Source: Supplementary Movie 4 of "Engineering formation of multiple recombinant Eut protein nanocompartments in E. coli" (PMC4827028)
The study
The authors ask which genes of the Salmonella enterica LT2 ethanolamine utilization (eut) operon affect the formation of microcompartments, protein-shelled bodies that enclose enzymes. They express eut genes in E. coli and also examine Salmonella itself, using fluorescence and electron microscopy.

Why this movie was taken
It examines the native host lacking one candidate gene, eutQ (only short stretches at its two ends remain); Supplementary Movie 3 is the wild-type counterpart. Cells carry EutC1-19-EGFP (green), EGFP fused to a short peptide that targets cargo into Eut microcompartments, and were grown on ethanolamine to induce them. Cells were held in mounting oil and filmed by widefield fluorescence with a 100x objective; images were deconvolved. Single panel, 100 frames. Green arrows are drawn on the image; the text does not explain them. Frame interval and scale are not stated. The file has no descriptive caption; its identity is taken from the numbering and text.

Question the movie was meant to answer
In cells without eutQ, how is the tagged GFP distributed within each cell, and does that distribution change over time?

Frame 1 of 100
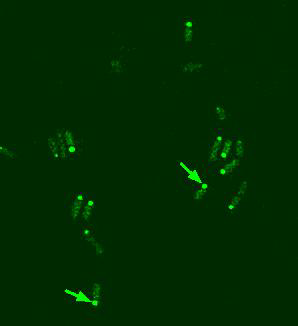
These are Salmonella cells in which growth on ethanolamine has induced the eut operon. Normally, Eut shell proteins assemble into polyhedral microcompartments around ethanolamine ammonia-lyase (EutBC) and its partner enzymes, which split ethanolamine and process the volatile, toxic acetaldehyde it yields. The first 19 residues of EutC act as an address tag, so EutC1-19-EGFP follows cargo into these bodies. In cells making normal microcompartments, such cargo usually appears as several puncta along the rod. EutQ, which is missing here, is thought to be an acetate kinase; in other work its N-terminal part binds both the shell and this EutC peptide, and so links cargo to shell [PMC12487888]. The movie asks where cargo goes without that link and whether it moves.

At the start, cargo is strongly polarized: many of the rod-shaped cells hold one compact, intense focus at or near one pole, including both arrowed cells, while fainter, grainy EGFP fills the rest of the rod. A few cells have only this dim signal, so accumulation varies between cells. The tagged protein probably collects in a single polar mass lodged outside the nucleoid. Other eutQ-deleted Salmonella form a polar cargo aggregate apart from their shell clusters [PMC12487888], but fluorescence of cargo alone cannot show whether a shell encloses this one. The fainter graininess could be unincorporated reporter or small assemblies, though deconvolution can exaggerate such texture.

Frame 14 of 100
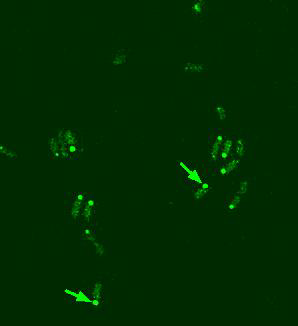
The polar cargo bodies stay put over this interval. In the settled cells, including both arrowed ones, each EutC1-19-EGFP focus keeps its pole and roughly its brightness, with no splitting, merging or travel along the rod. The dim grains shift from frame to frame, but that is indistinguishable from noise, so it does not demonstrate moving assemblies.

The clearest change is a loosely held cell near the top. It swings round its focus-free end, which hardly moves, so that the whole rod flips over in frames 5–8, lies sideways in frame 7, stands upright again by frame 9, and then leaves from frame 12. The middle of the rod is displaced by more than half a cell length in the flip, as expected if the rod turns and its cargo turns with it. Cargo crossing a stationary rod would have left the rod in place. The cell is probably stuck at its cargo-free pole and turned by flagella, Brownian motion or flow until it detaches. Other focus-bearing cells pass briefly through the field.

This fits a body too large to diffuse easily past the nucleoid, or one attached at the pole. Without eutQ, cargo is still concentrated, but its fixed position cannot tell a shelled body from an aggregate.

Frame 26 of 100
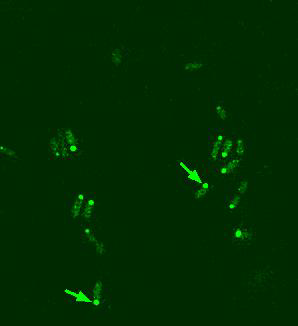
The cargo bodies remain parked: every settled cell with a polar EutC1-19-EGFP focus keeps it at the same pole, and no dim cell gains one. Over this stretch there is thus no sign of cargo being redistributed or of new bodies forming, although steady brightness cannot exclude molecules exchanging between focus and cytoplasm.

Two end-to-end pairs hint at how cells without a focus arise. In each, one rod carries the focus at its outer end while its partner has only dim signal. If these are sisters from a recent division, the outer end is the old pole, and a body stuck there would pass to just one daughter. Protein aggregates in E. coli are inherited this way, but no division is seen here.

Unattached cells keep drifting through. One now below the right-hand pair has an intense focus at one end of a faint body, so the lopsided cargo is not confined to settled cells.

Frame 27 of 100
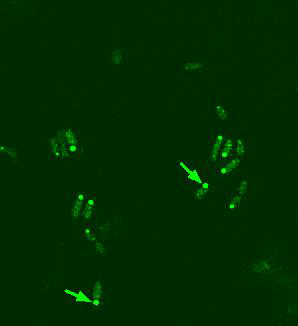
The settled cells hold their cargo exactly as before. Both arrowed cells and their neighbours keep one EutC1-19-EGFP focus at the same pole, so a single frame step brings no redistribution that can be resolved.

Only unattached cells change. The one with the intense focus below the right-hand end-to-end pair is gone, body and focus together, while its settled neighbours are undisturbed. It most likely swam or was carried out of the focal plane or the field. Bleaching or dispersal of its cargo is unlikely, since the dim cell body vanished too and adjacent foci did not fade. A hazy cell toward the lower right has become brighter, probably by drifting closer to focus rather than by gaining reporter, and another faint blur has appeared beside the left-hand end-to-end pair. Neither can be matched to the departed cell, and both are too blurred to show whether they carry a focus.

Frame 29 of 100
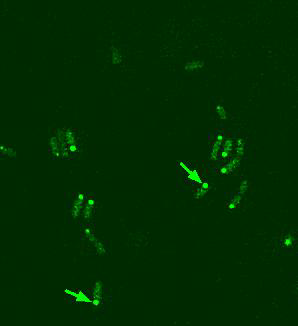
Settled cells still hold their cargo in place: every polar EutC1-19-EGFP focus, including both arrowed ones, keeps its pole, and none is gained or lost.

The traffic is again among unattached cells. The hazy cell at the lower right is gone one frame later, and in the next a compact, intense focus appears near the right-hand edge with almost no rod around it. Because it arrives within a single frame step, a cell has probably moved into focus there; assembling so much cargo anew that quickly is unlikely. The missing rod would fit a cell tipped on end, so that focus and body overlap, or one whose body is too dim or too far out of focus to see. A cargo body released from a broken cell is also possible. It may be the hazy cell returning, but the gap prevents matching them. The faint cell beside the left-hand end-to-end pair moves away from it and almost fades out, probably leaving focus.

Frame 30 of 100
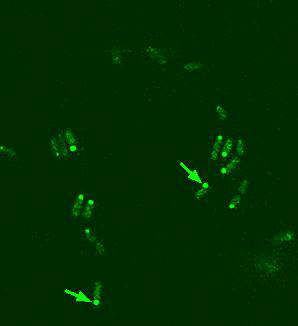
The compact signal near the right-hand edge probably belonged to a whole cell standing on end. One frame later, almost the same spot holds a faint rod lying roughly flat, brighter toward its outer end. This favours a tipped cell that has since swung over, and makes a cargo body released from a broken cell less likely, although one cell replacing another between frames cannot be excluded. The bright end is now much weaker than the earlier focus. Fast dispersal of the cargo is not needed to explain that: the end may have left the focal plane, or the end-on view may have stacked EutC1-19-EGFP from the whole rod into one spot.

Other unattached cells are also on the move, with a broad blur below this rod and a faint elongated cell between the two dim ones at the top, both probably drifting in from out of focus. Settled cells, including both arrowed ones, keep their polar cargo unchanged.

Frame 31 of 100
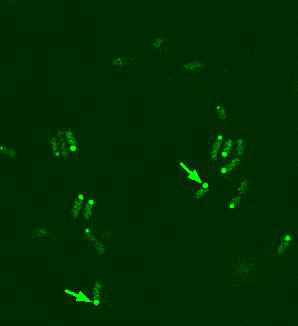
The unattached cell near the right-hand edge now shows the same layout as the settled ones, with one compact EutC1-19-EGFP focus at one pole and dim, grainy signal along the rod. Its focus was weak one frame ago and is sharp again, so the cargo body most likely persisted and its end of the cell had tilted out of the focal plane. Dispersal and reassembly within one frame step would be far less plausible. This strengthens the whole-cell reading over a released cargo body.

The bright end has barely moved since the last frame while the rest of the rod has swung round it, so the cell may be loosely held near that pole, though two frames cannot establish tethering. The left-hand dim cell at the top has also changed orientation, and nearby blurs are drifting in or out of focus.

Settled cells, including both arrowed ones, keep their polar cargo in place.

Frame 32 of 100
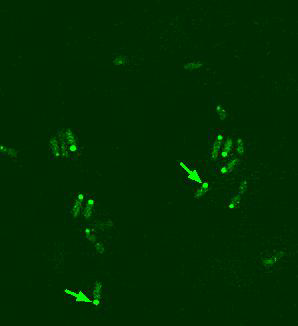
The unattached cell near the right-hand edge has left its place, so the tethering near its bright pole suggested last time now looks unlikely, or was brief. The site that held its compact EutC1-19-EGFP focus is empty, and about a cell length away lies a faint, elongated shape, brighter and broader at its inner end but without a sharp focus. This is probably the same cell, shifted and tilted or smeared by movement during the exposure. The hazy cell that lay nearby is gone too, however, and could instead be the one that came into focus here. Either way, the missing focus is not evidence that cargo dispersed, because the cell itself moved.

Other loose cells also come and go: the uppermost blur and the one left of the left-hand end-to-end pair vanish, while a faint elongated cell appears beside that pair. Settled cells, including both arrowed ones, keep their polar cargo, so the turnover is of drifting or swimming cells rather than cargo bodies.

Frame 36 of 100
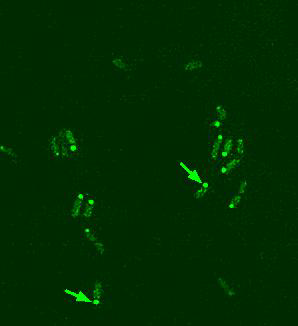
The loose cell near the right-hand edge still had its cargo. One frame after its focus seemed lost, a compact EutC1-19-EGFP body is sharp again at the shape's brighter inner end, with a dim rod trailing outward. This supports tilt or motion blur rather than dispersal. The cell then leaves, and only a faint blur remains briefly higher up. The faint rod now at the lower right, slightly brighter at one end, may be another visitor.

In the last frame step an intense focus appears between the small upper cell and the right-hand cluster. It lies just beyond and beside the small cell's lower end, with almost no rod of its own, so it is probably cargo in a newly arrived, tipped cell. Sudden assembly in the small cell is less likely, but one frame cannot settle this.

The left-hand dim cell at the top keeps reorienting in place, suggesting loose attachment. Both arrowed cells and their settled neighbours keep their polar cargo.

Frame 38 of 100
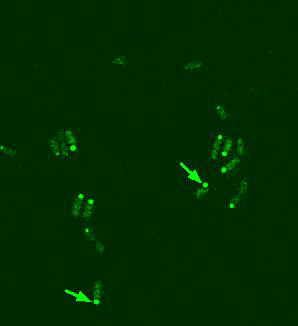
The intense EutC1-19-EGFP focus that appeared beside the small upper cell was most likely cargo carried by a passing cell. It is gone one frame later, while the small cell keeps its shape and its own weaker focus at the opposite pole. Had the small cell built that body, it would have had to assemble and lose it within two frame steps, which is far less plausible than a tipped cell swimming or drifting through.

Other visitors are just as brief. The faint rod at the lower right leaves, and a hazy cell appears between the left-hand groups and then nearly fades out. For one frame, two closely stacked bright spots show at the upper right-hand corner. They could be two cargo bodies in one cell, two neighbouring cells, or one focus caught moving, so they are not good evidence for multiple bodies per cell.

The left-hand dim cell at the top now looks shorter, probably tilting. Both arrowed cells and the other settled cells keep their polar cargo.

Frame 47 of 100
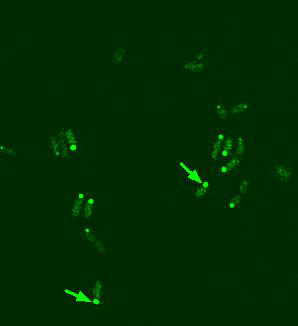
Cargo bodies stay parked at their poles in the settled cells, and the differences between them persist. The weaker EutC1-19-EGFP foci, as in the small upper cell and the leftmost rod of the left-hand cluster, stay weak beside the large, intense ones, with no clear growth or loss. Each body has probably kept the cargo it gathered before filming, though with no frame interval stated, slow growth cannot be excluded, and the brightest foci are too near the display limit for modest growth to show.

A newcomer beside the small upper cell repeats the layout. It first appears as a dim, grainy rod, and in the next frame lies at a new angle with a modest focus at its outer end. That focus more likely came into view as the cell turned than assembled there.

Other visitors show why a vanishing focus need not mean lost cargo. A compact bright body between the left- and right-hand groups is bright in frame 40, nearly gone in 41, and bright again close by in 42. This is probably one cell dipping out of focus, though two cells are possible. Another near the left edge lasts a single frame, and late arrivals appear at the right edge and above the right-hand dim top cell. The left-hand dim top cell keeps reorienting in place, which still fits loose attachment.

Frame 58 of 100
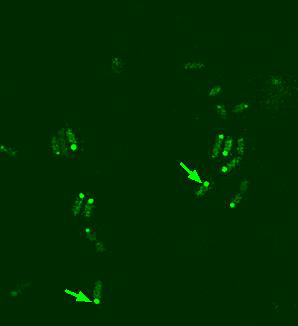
Cargo remains locked at the pole even in a cell that has only recently settled. The newcomer beside the small upper cell has stopped wandering: it holds one position and angle throughout, and its modest EutC1-19-EGFP focus stays at the same outer end, neither growing nor moving inward. It has probably stuck to the glass, and settling brought no visible rearrangement of its cargo. That makes it less likely that polar foci result from attachment itself, as does the same layout in drifting cells.

Another short rod arrives just above the small upper cell and stays in place for the last few frames. It has only grainy signal and no clear focus, though a tilted cell could hide one. An intense body at the right edge comes and goes within a few frames, most likely cargo in a passing cell.

Both arrowed cells and the longer-settled neighbours are unchanged, with no obvious bleaching of their foci.

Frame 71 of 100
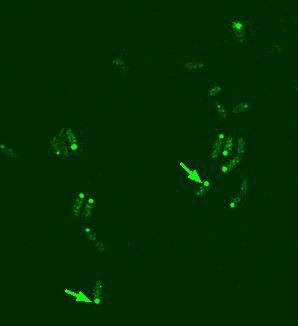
Cargo placement is stable in both kinds of cell, those with a polar body and those without. The short rod that arrived above the small upper cell holds its position and angle throughout, yet shows only grainy EutC1-19-EGFP and gains no clear focus. It has probably stuck to the glass as a dim cell, and a focus hidden by tilt remains possible. Its neighbour, settled slightly earlier, keeps its modest focus at the same outer end. Whether a cell has a large body was thus probably decided before filming, perhaps by inheritance or differing expression.

Among the loose cells, the haze at the upper right sharpens in frame 59 into two separate bright bodies, then is a haze again one frame later and fades. These are probably two cargo-bearing cells crossing the focal plane together, since cargo could hardly condense and disperse in single frame steps. Later a blur appears farther up and, over the last two frames, an intense focus comes up at one end of a dim rod close by. This is probably one cell entering the focal plane rather than cargo condensing. The left-hand dim top cell still pivots in place.

Both arrowed cells and the other settled cells keep their polar foci without splitting or movement.

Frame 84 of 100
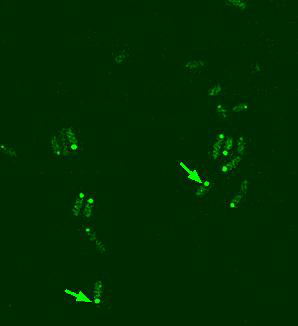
Settled cells still keep their cargo at the pole: both arrowed cells and their bright neighbours show one EutC1-19-EGFP focus each, with no splitting, migration or obvious fading. Foci that stay this fixed through so much of the movie fit a large or anchored body, though not specifically a shelled one.

The newcomer beside the small upper cell is held less firmly than I suggested earlier. Around frame 80 its rod turns by roughly 10 degrees and stays near the new angle, while its focus-bearing outer end barely moves. It is probably attached near that pole and shifted by Brownian motion or flagella. The focus stays at that end throughout, so the turn does not dislodge the cargo.

The bright visitor at the upper right keeps its focus to frame 73, shows only a dim, grainy rod in frames 74 and 75, and an intense focus is back at the top edge in frame 76 before only dim signal is left there. If this is one cell, its cargo-bearing end has probably tilted out of focus and back. Two cells are also possible. Neither reading requires the cargo to disperse.

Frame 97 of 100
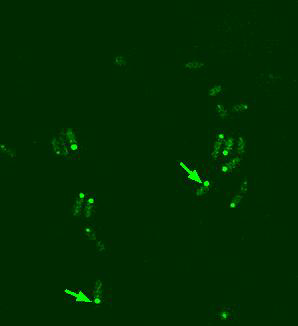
With the movie almost over, cargo placement in settled cells has not visibly changed: both arrowed cells and their bright neighbours each keep one intense EutC1-19-EGFP focus at the same pole. The weaker foci of the small upper cell and the cell beside it flicker without leaving their ends, so they show no steady loss or gain over this stretch. Without eutQ, these cells thus concentrate cargo into a fixed body. The wild-type counterpart movie looks different: most settled rods carry several puncta along their length, and some of these shift. That supports a role for EutQ in spreading cargo along the cell. Whether the polar body is a shelled microcompartment or an aggregate would need a shell label or electron microscopy.

Only loose cells change. The dim rod at the upper right edge turns, and in frame 87 shows an intense focus at one end with the rod trailing from it, so a cell that looked empty was probably carrying cargo out of focus. It then blurs, brightens briefly in frame 90 and disappears, probably leaving focus. Near the lower right, a faint patch appears and then sharpens into a bright focus with a hazy surround and no clear rod. This is most likely a tipped cell coming into focus; assembling so much new cargo in one or two frame steps is less likely.

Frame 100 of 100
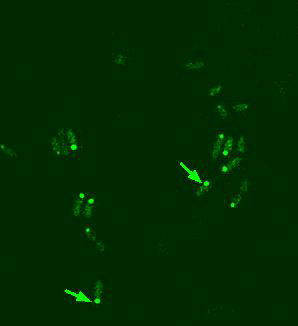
Cargo stays at the pole to the end: both arrowed cells and their bright settled neighbours each keep one EutC1-19-EGFP focus, and the dim cells gain none. Once the slow drift shared by the whole field is removed, the foci that can be followed one by one end within about a twentieth of a cell length of where they began. Weak foci are roughly a quarter dimmer than at the start, but the rods have mostly dimmed too, by up to about a fifth. Bleaching or slight defocus therefore probably explains most of it, not cargo leaving the bodies. Without eutQ, then, cargo in many cells sits mainly in one stable polar body, with a dim remainder along the rod. That fits a large or anchored body held outside the nucleoid, such as the shell-free cargo aggregate reported for other eutQ mutants [PMC12487888], though no shell is labelled here.

The bright visitor at the lower right supports the tipped-cell reading. In the next frame its focus is weaker and slightly displaced, and a faint, hazy outline extends from it like a cell body; both then fade almost to nothing over two frames. Because body and focus are lost together while settled foci stay bright, the cell has probably left the focal plane rather than dispersed its cargo.

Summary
Salmonella growing on ethanolamine makes Eut enzymes and shell proteins. These normally enclose ethanolamine breakdown and its toxic acetaldehyde intermediate, and EutC1-19-EGFP reports where tagged cargo goes. Without eutQ, many cells already hold one intense cargo focus at or near a pole in frame 1, with dim, grainy signal along the rod; others have only the dim signal. Settled cells, including both arrowed ones, keep this layout through frame 100, without visible splitting, travel or lasting loss of foci. Relative to the slow drift of the field, the tracked foci shift by no more than about a twentieth of a cell length.

The visible changes come from loose cells. One swings round its cargo-free end, carrying its focus with it, and leaves by frame 15. Others pass through the focal plane throughout, as in frames 36, 59, 76 and 87. Two newcomers settle by frame 58, one with a modest polar focus and one without a clear focus, and neither visibly redistributes cargo. The body is therefore probably large or anchored, held outside the nucleoid. In other work EutQ binds both the shell and the EutC targeting peptide, and its loss leaves a polar cargo aggregate apart from the shells [PMC12487888], which this movie matches. Elapsed time is unknown because the frame interval is not stated.

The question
The movie answers the question clearly for settled cells over the filmed period. Tagged GFP is uneven: typically one bright focus at or near a pole plus dim signal along the rod, with some cells lacking a clear focus. This distribution does not visibly change, as frames 1, 29, 58 and 100 show. Brief appearances, such as the focus beside the small upper cell in frame 36, are best explained by passing cells. A modest dimming by frame 100 affects both weak foci and rods, so bleaching or focus drift is its likeliest main cause. The brightest foci are near the display limit, so small gains or losses in them would be missed, as would changes slower than the movie or molecular exchange at steady brightness.

In the wild-type movie most settled rods instead hold several puncta, some of which shift. This supports a link to eutQ, although that movie has few cells at a different magnification, and two loosely held wild-type cells also show a single bright end. The movie cannot show whether foci are shelled compartments or aggregates; that needs a shell label or electron microscopy.

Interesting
1. In two end-to-end pairs, only one rod has a clear focus, at its outer end (frames 1–100). If they are sisters, the old-pole daughter may inherit the body whole, as E. coli aggregates collect at old poles [PMC3636022]. Confidence is low to moderate, since no division was seen. Lineage filming through several divisions with marked old poles would test this.

2. Neighbouring cells differ persistently: some have intense foci, some weak ones and some none. Inheritance or uneven eut expression could explain this. I am confident of the difference, though tilt may hide some foci, but unsure of its cause. A second reporter for eut promoter activity, with z-stacks and total EGFP per cell, would help separate the explanations.

3. Dim, grainy cargo coexists with the stable focus. It could be free reporter exchanging with the body, or small assemblies excluded from it. A fixed position does not mean fixed molecules: another protein held at the pole by nucleoid exclusion in E. coli exchanges between the two poles [PMC5966378]. Confidence is low because noise and deconvolution affect the texture. Bleaching the focus and measuring recovery would test exchange; a shell marker with correlative electron microscopy would test for small assemblies.

